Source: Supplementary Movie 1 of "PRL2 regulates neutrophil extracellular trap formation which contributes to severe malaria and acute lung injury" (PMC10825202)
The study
The authors infect C57BL/6 mice with the malaria parasite Plasmodium berghei ANKA and test what PRL2 in myeloid cells does in the disease, including in neutrophils and their release of extracellular DNA traps (NETs).

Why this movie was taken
To watch neutrophils and extracellular DNA in the lungs of live, anaesthetised mice on day 7 after infection. Left panel, WT: wild-type mouse. Right panel, CKO: mouse lacking PRL2 in myeloid cells (conditional knockout). Red is a PE-labelled Ly6G antibody marking neutrophils; green is Sytox Green, a DNA dye that does not enter intact cells, used to show extracellular DNA. Both were injected into a vein. Red and green overlap looks yellow. Two-photon imaging, one z-stack of about 6 µm (3 µm steps) every 10 s for 30 min. Clock at lower left in h:min:s; scale bars 20 µm. Supplementary Movies 1 and 2 share one description, so how they differ is not stated.

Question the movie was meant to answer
How do neutrophils and extracellular DNA in the infected lung behave over 30 min, and does this depend on myeloid PRL2?

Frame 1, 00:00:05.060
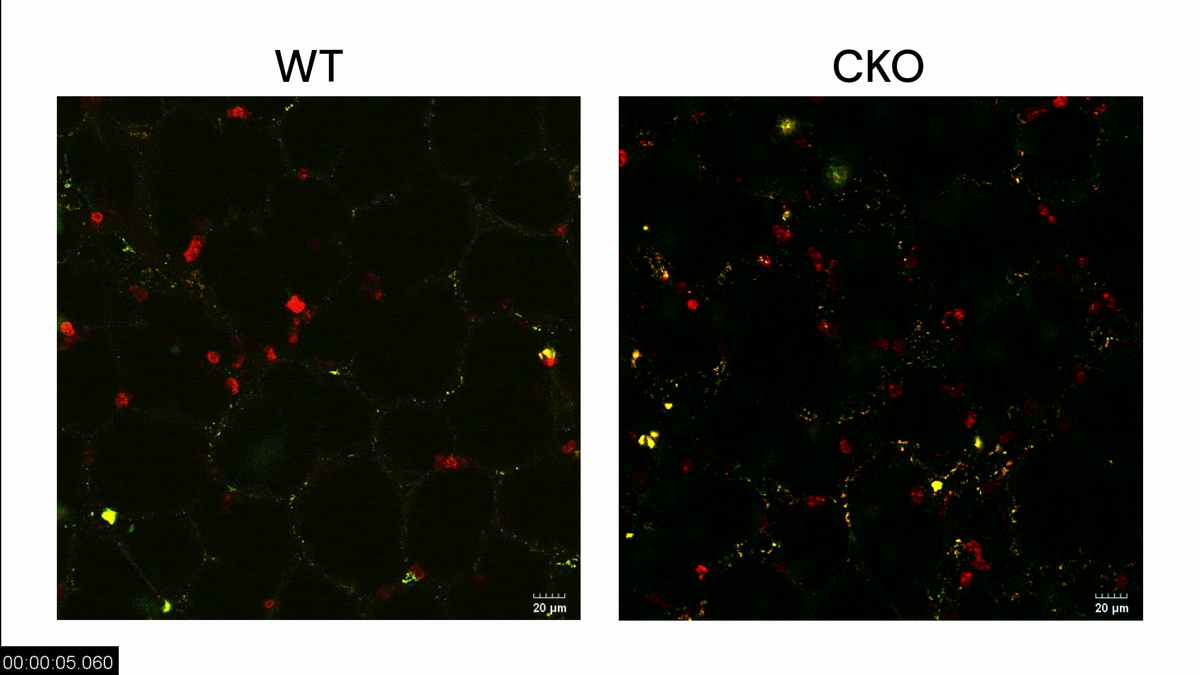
The lung is trading gas across thin alveolar walls packed with capillaries, and neutrophils are lodged throughout that network. The dark rounded compartments are air spaces, and faint speckled septa outline them. Neutrophils normally pause here because lung capillaries are narrower than the cell, so they must deform to squeeze through [PMC12126238]. In severe malaria, parasitised red cells, activated endothelium and cytokines are thought to hold more of them. Activated neutrophils can expel chromatin as NETs, which trap material but can also injure vessels. The movie asks whether loss of myeloid PRL2 changes this behaviour.

At day 7, both lungs already hold many neutrophils. Several show Ly6G as a rim around an unlabelled, Sytox-negative interior, as expected of intact cells, and one elongated wild-type cell is probably squeezed along a capillary. Only a few compact bodies in the wild type carry strong signal in both channels; one of them caps a neutrophil at the field's edge. The knockout field has more double-positive bodies and septal specks. Its brightly labelled neutrophils are about as numerous, with extra dim ones, but the two panels have different background levels, so faint signals compare poorly, and this is one field per genotype.

The double-positive bodies could be dying neutrophils with leaky membranes or NET remnants, but autofluorescent macrophages or debris could also appear in both channels. A single frame cannot show DNA being released, so the coming frames must show whether cells crawl, stay arrested or become permeable.

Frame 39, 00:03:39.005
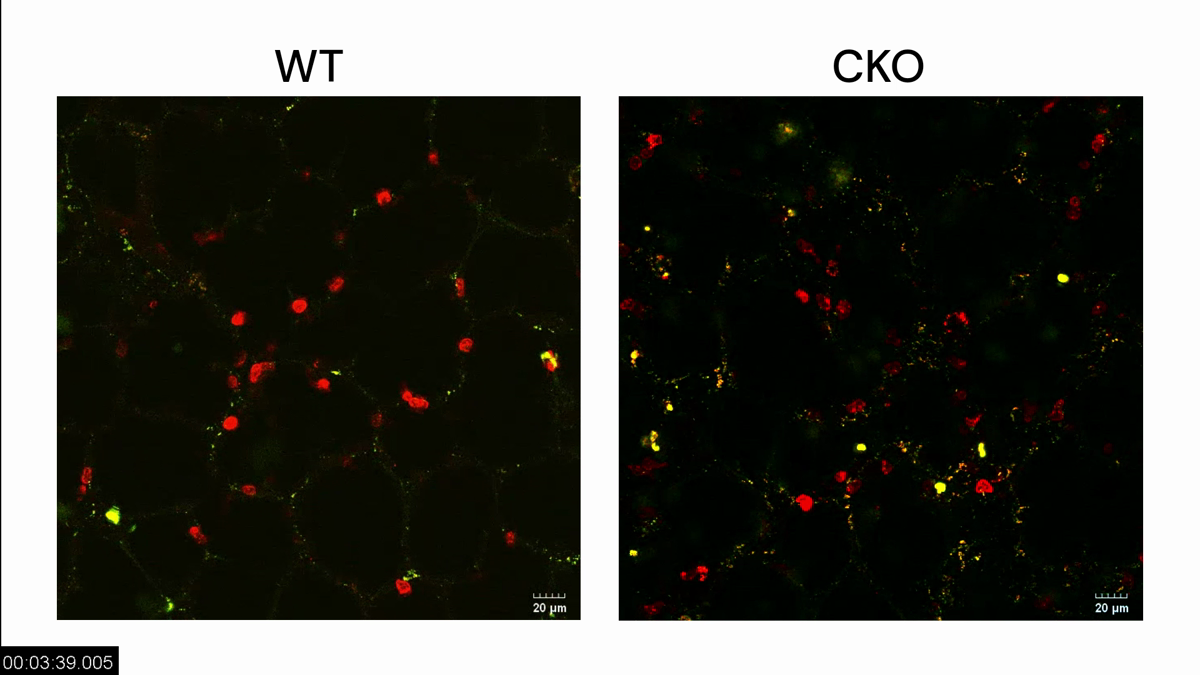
Neutrophils in both lungs are passing through the capillary bed in stops and starts, so "lodged" in my first note was too strong for many of them. In the wild type, cells appear on septa and others vanish within about 30 s, probably swept along by flow, while several then hold position for two minutes or more. A central cluster thins after about a minute. The cell left at that site is elongated, then rounds up without moving on, as expected of a deformable cell held in a narrow segment, though adhesion could also hold it.

The wild type's double-positive bodies stay put. In the knockout, DNA-bearing material is also travelling: at about 0:45 a Sytox-positive streak some 15 µm long is caught in a single image and gone in the next, as expected of debris in flow. Half a minute later a diffuse Sytox cloud surrounds one neutrophil for one image, and the cell is then left with an intact-looking Ly6G outline, so this was probably passing material rather than its own DNA. A faint Sytox spot enters a septum by about 1:36, shifts roughly 12 µm, brightens by about 2:07 and then stays, which favours delivery by blood over a cell failing in place. Another body has appeared by this frame. No DNA strands spread from any of them, and the septal specks barely change, arguing against fresh release there.

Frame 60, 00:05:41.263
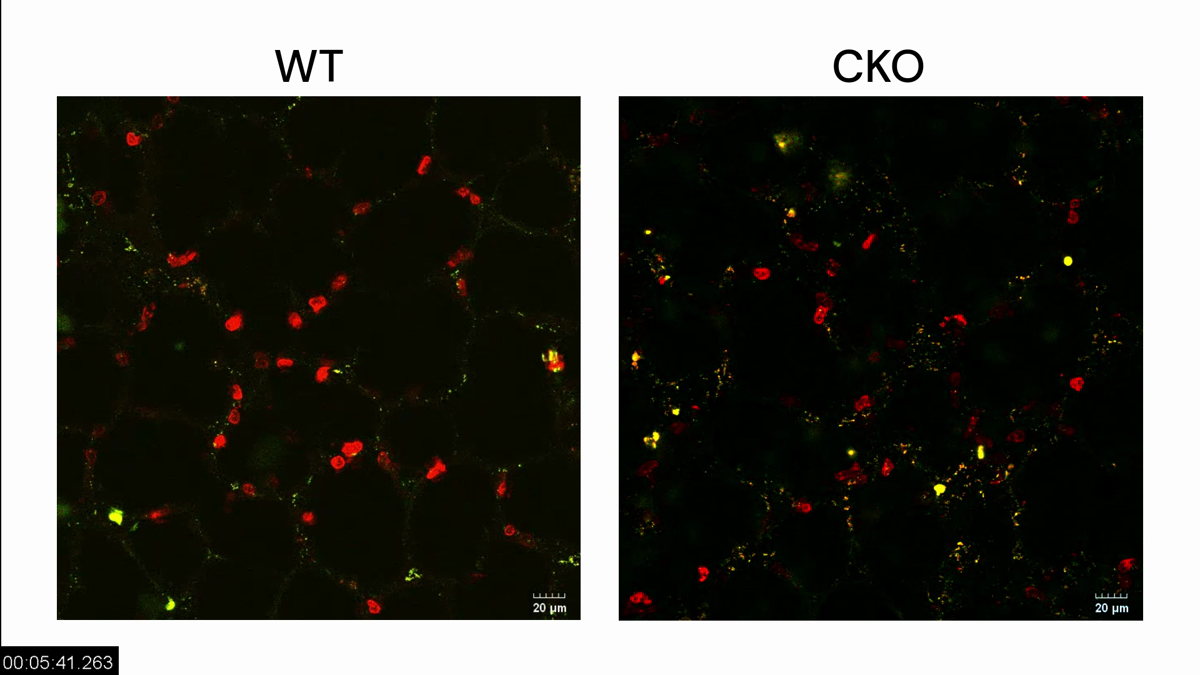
Wild-type neutrophils are now queuing along the septa, as expected if slow or held cells block narrow segments, though adhesion to inflamed endothelium could do the same. One arrives stretched beside another, rounds up within about 30 s, and three cells then hold in a file above the central alveolus. On that alveolus's wall, one cell creeps about a body length along the septum and stops, too slowly for free flow, and a second file of three stands there by the end. Others appear or vanish between images, and another joins a neutrophil already held for about a minute. Their Ly6G rims stay Sytox-negative, so arrest alone is not making these cells permeable.

In the knockout, neutrophils also come and go. One double-positive body jumps about 13 µm and then stops, which suits a loose cell or fragment in a vessel better than an anchored NET. Another shrinks and dims for about 20 s, then is bright again at the same place by 5:41, so it probably tilted or dipped out of the focal volume rather than broke up. No DNA strands spread in either lung. The knockout no longer shows more neutrophils, so that count was partly a snapshot of traffic.

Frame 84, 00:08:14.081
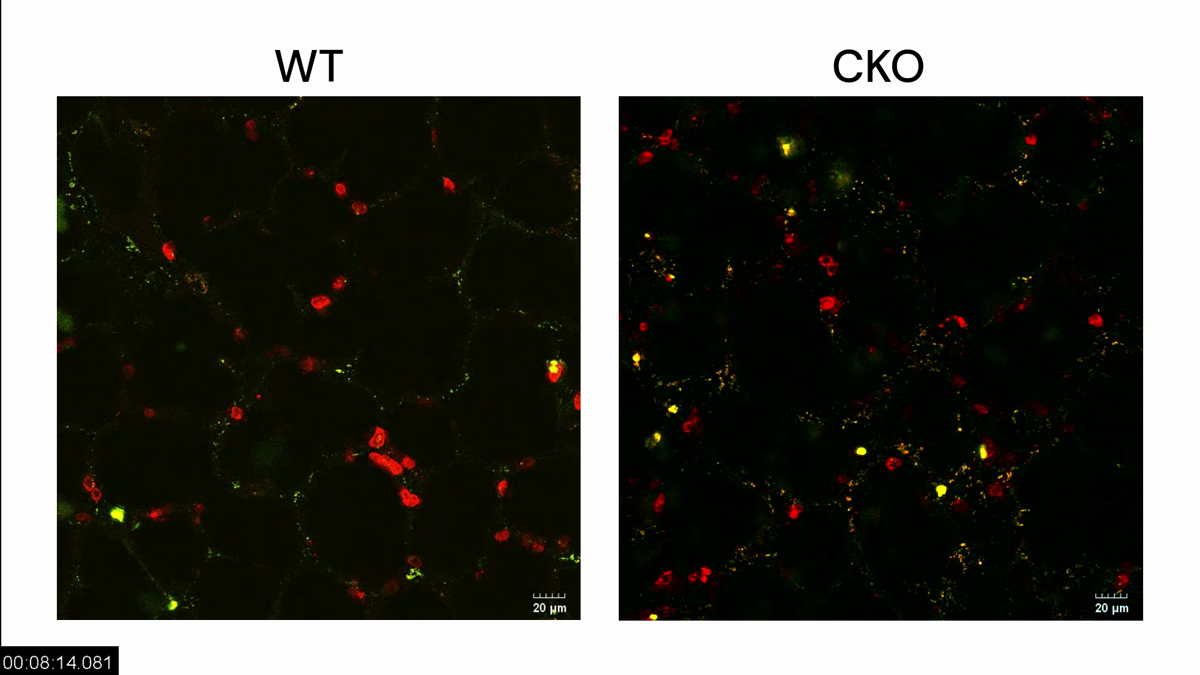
Wild-type neutrophils are redistributing within the capillary bed: one traffic jam clears while another builds. The file above the central alveolus loses one cell after about a minute and a half. The file on that alveolus's wall holds until about 7:45, then two of its cells leave, so their arrest is reversible. At a junction between alveoli, a pair grows into a packed chain of about four or five cells, some stretched against one another. Blocked flow, adhesion to endothelium or chemical recruitment could all build this chain; no converging crawl is visible to show swarming. A large neutrophil beside the alveolus above holds throughout. The crowded cells remain Sytox-negative, so crowding has not visibly triggered DNA release.

In the knockout, no comparable packed chain forms, but from about 6:40 to 7:30 several neutrophils stretch into elongated, angled shapes as they thread a speck-lined junction of septa, then are gone. They show no visible dye uptake on the way, so passing Sytox-positive specks does not by itself make them permeable. One double-positive body shifts by roughly 10 µm and then disappears, probably carried off by blood. The body that dimmed and recovered grows slightly larger and shifts a little, which again fits movement through focus. Neither lung shows spreading DNA.

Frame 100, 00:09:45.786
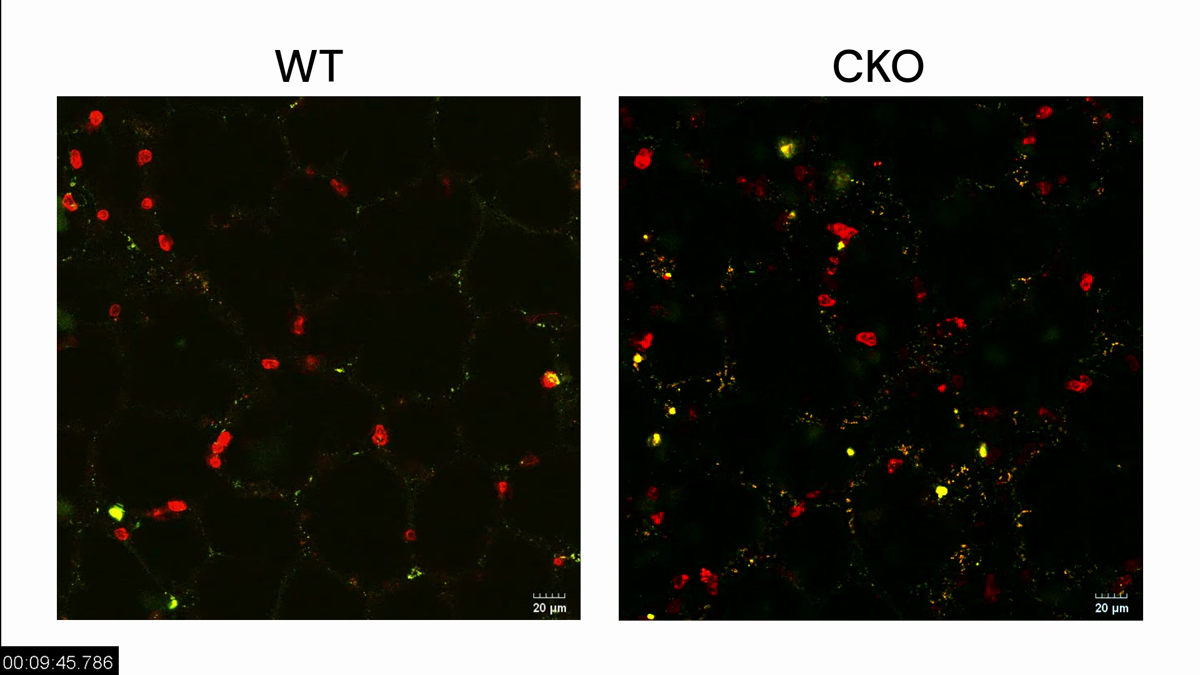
The wild-type capillary bed is clearing and refilling within tens of seconds. The packed chain collapses between two consecutive images, about 10 s apart, to one held neutrophil at its core plus a neighbour downstream. That abrupt loss suits release of a temporary blockage better than firm adhesion of the whole group or swarming, since swarms in other tissues usually persist for many minutes. The remaining cell stretches and rounds again in place. The large neutrophil beside the alveolus above holds until the last moments, then leaves, so even minutes-long arrest is reversible. Another sits against a stationary cluster of Sytox-positive specks for about a minute and leaves with no visible dye uptake. Meanwhile a loose group of about seven collects on other septa, and a short file forms beside another alveolus.

In the knockout, neutrophils now form a short line along one septum. A Sytox spot that had been small on this septum for more than two minutes becomes bright and larger from about 8:45, as the cells stop around it, and stays. It could be a trapped fragment that gathers material or comes into focus as the vessel fills; no neutrophil is seen converting. Another body fades, and a smaller one sits about 6 µm away, perhaps its remnant. Neither lung shows spreading DNA.

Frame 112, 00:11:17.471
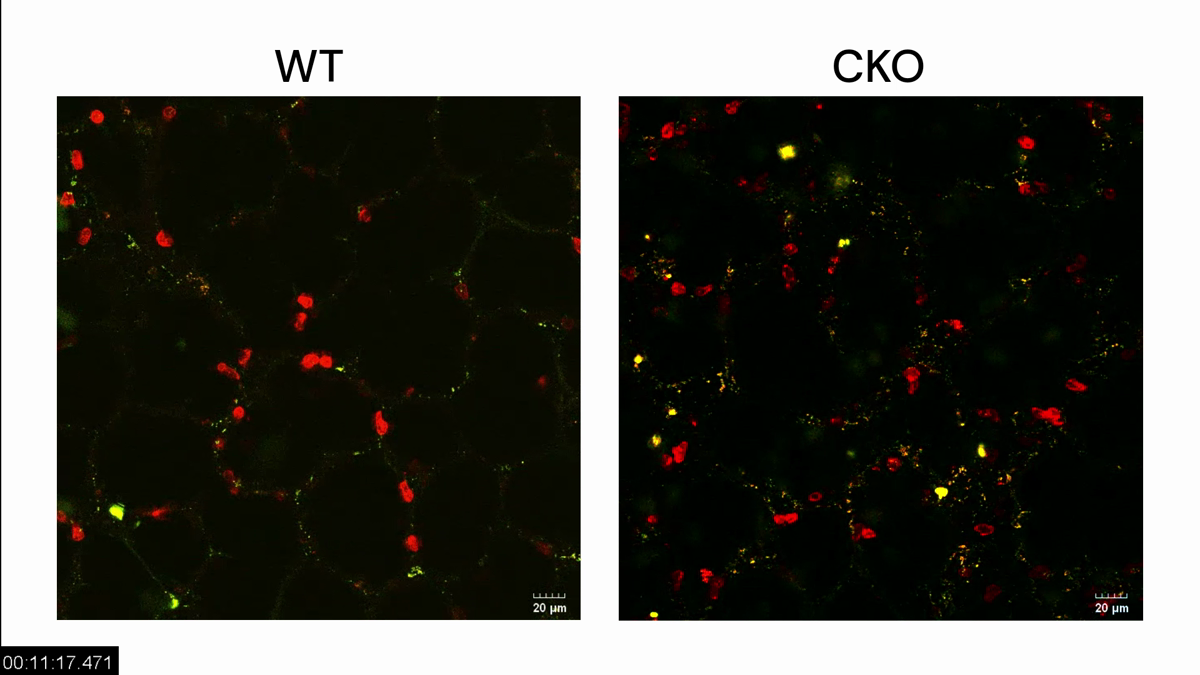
Wild-type neutrophils are advancing and stopping again around the same alveoli, so the narrow or sticky sites seem to outlast the cells they hold. The short file beside the central alveolus breaks up within about a minute, leaving cells spaced along its wall. The junction cell stays and is joined by another, and by the end two cells pack together nearby. One neutrophil opposite holds throughout, stretched along its septum, while two more lodge beyond it in the last 30 s. The loose group loses about three members, and others replace them.

At the wild-type field's edge, the neutrophil that has been capped by a Sytox-bright clump since the start, and has crept with it by some 20 µm, finally loses it. The clump fades to a trace, Ly6G remains for about half a minute, then both go. A neutrophil stuck to or carrying DNA-bearing material for ten minutes fits this better than permanent permeability, though focus drift could contribute.

In the knockout, the line of neutrophils largely disperses but its double-positive body stays, now two-lobed, so it is held independently of those cells. Another body fades to almost nothing. No DNA strands spread in either lung.

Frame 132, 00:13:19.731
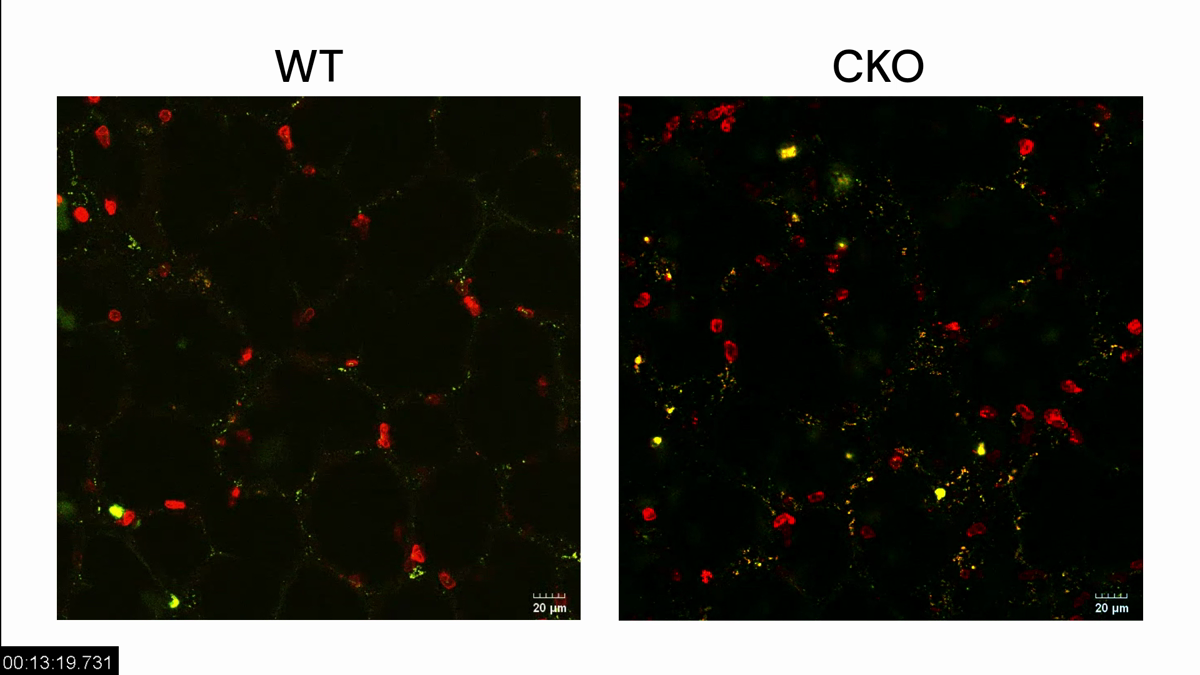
Wild-type neutrophils clear another blockage while cells at other sites stay arrested, so release is local rather than a lung-wide surge in flow. The two pairs packed around the alveolar junction stretch, then leave just after 11:48, including the cell that had held there for minutes. A neighbouring pair stays about a minute longer before one cell goes, and the stretched neutrophil opposite still holds.

Beside a stationary double-positive body, one of two neutrophils on the adjoining septum edges about 10 µm closer over a minute and a half and presses against the body only from about 12:50. That pace, roughly 7 µm a minute, is far too slow for flow and close to the crawling reported in inflamed lungs, about 10 µm a minute [PMC7683517], though slow squeezing toward a blockage would look similar. A second neutrophil touches the body from another side for about 30 s and leaves. Neither takes up visible dye.

In the knockout, neutrophils keep exchanging, with a loose group persisting on one septum and another gathering at the field's edge. The double-positive body on the septum, held until about 12:49, shrinks to a faint spot by the end. Its remnant could reflect fragmentation, partial removal by blood or a focus shift. Other large bodies stay put, and neither lung shows spreading DNA.

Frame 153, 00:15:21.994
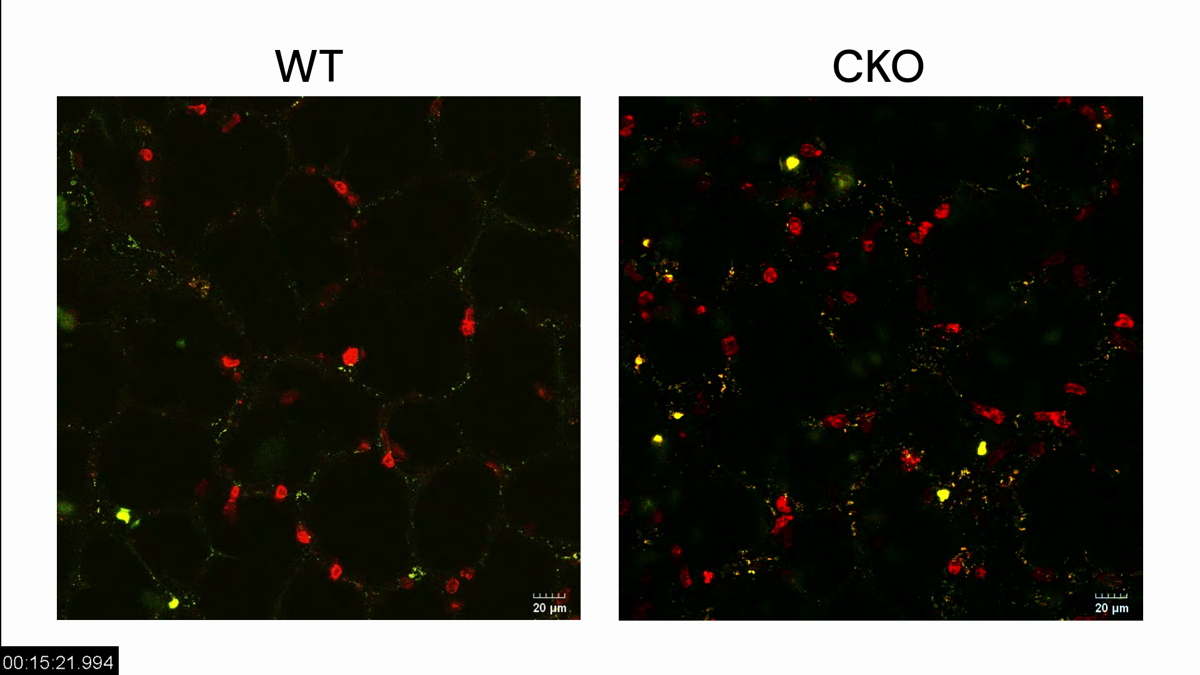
Wild-type neutrophils continue to work through the narrow capillary network, and their contacts with Sytox-positive material prove temporary. The cell pressed against the large double-positive body leaves almost immediately, with no visible dye uptake while in view. Another rests on the stationary cluster of Sytox-positive specks, where an earlier cell also stopped, for over a minute and is gone by 15:21. At one junction, a held neutrophil stretches into a forked shape, perhaps joined by a second cell, then shifts roughly 10 µm and compacts. Another advances a similar distance along a septum over two minutes, trailing a thin tail. Intravascular crawling or slow squeezing could explain either. By the end, three cells line one alveolar wall.

In the knockout, two neutrophil groups persist on septa while others turn over. A larger double-positive body arrives about 20 µm from the small one at about 14:40, while the small one is still in place, so these are two objects. The small one is gone by the next image and a Sytox-negative neutrophil stands close by. The newcomer is stretched once, shifts and vanishes about 30 s later, as expected of loose material carried by blood. Another body rounds up and brightens after a slight shift, so focus could contribute. Neither lung shows spreading DNA.

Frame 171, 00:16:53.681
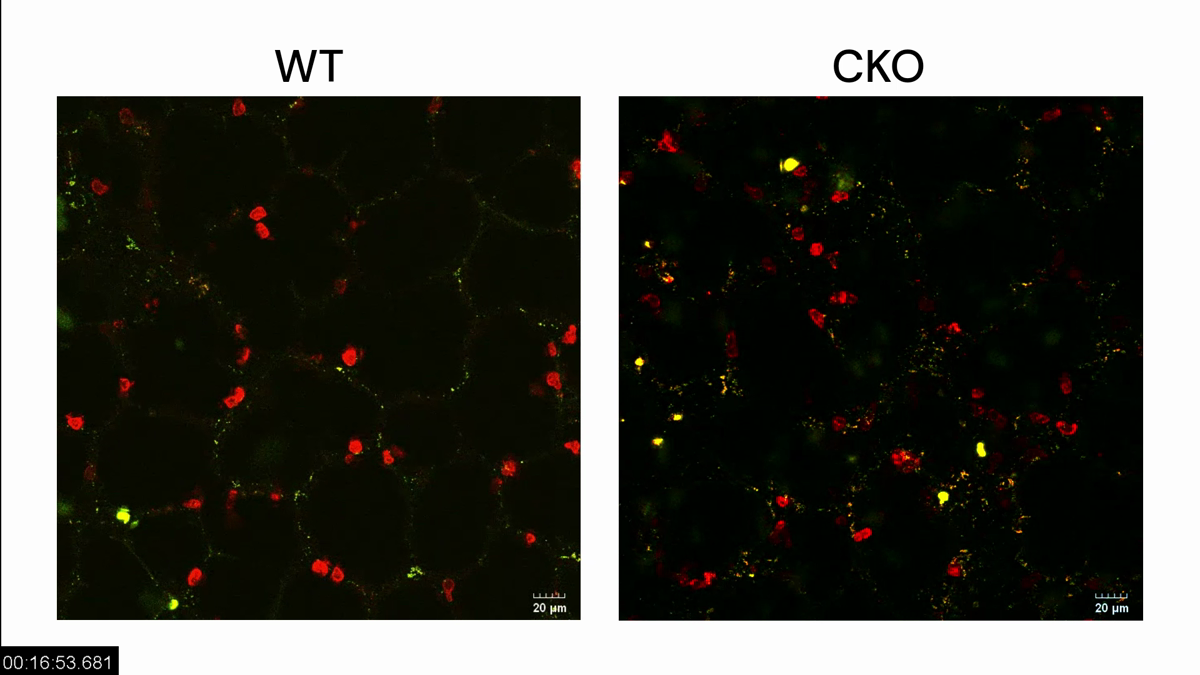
Wild-type neutrophils empty from several capillary sites and then refill some of them within about a minute, which supports recurring narrow or sticky segments. The three-cell file on the alveolar wall breaks up within about 30 s, and a new pair occupies the same wall by 16:23 and stays. Another pair forms beside the junction cell, while two cells pack together near an upper alveolus at the end. The neutrophil above the central alveolus remains held, stretching along its septum and rounding again without advancing.

One wild-type neutrophil settles over a small stationary septal speck and shows a double-positive core for about a minute; when it leaves, the speck is still there. So the core was probably the speck seen through or against the cell rather than dye entering its nucleus.

In the knockout, neutrophils keep exchanging and one septal group largely disperses late, but the large double-positive bodies stay put. At about 15:52 a neutrophil comes to rest against a granular, cell-sized, dimmer body that has not moved since the start, and stays. That body could be a macrophage with autofluorescent or engulfed material, and the neutrophil may be adhering to it or simply blocked beside it. Neither lung shows spreading DNA.

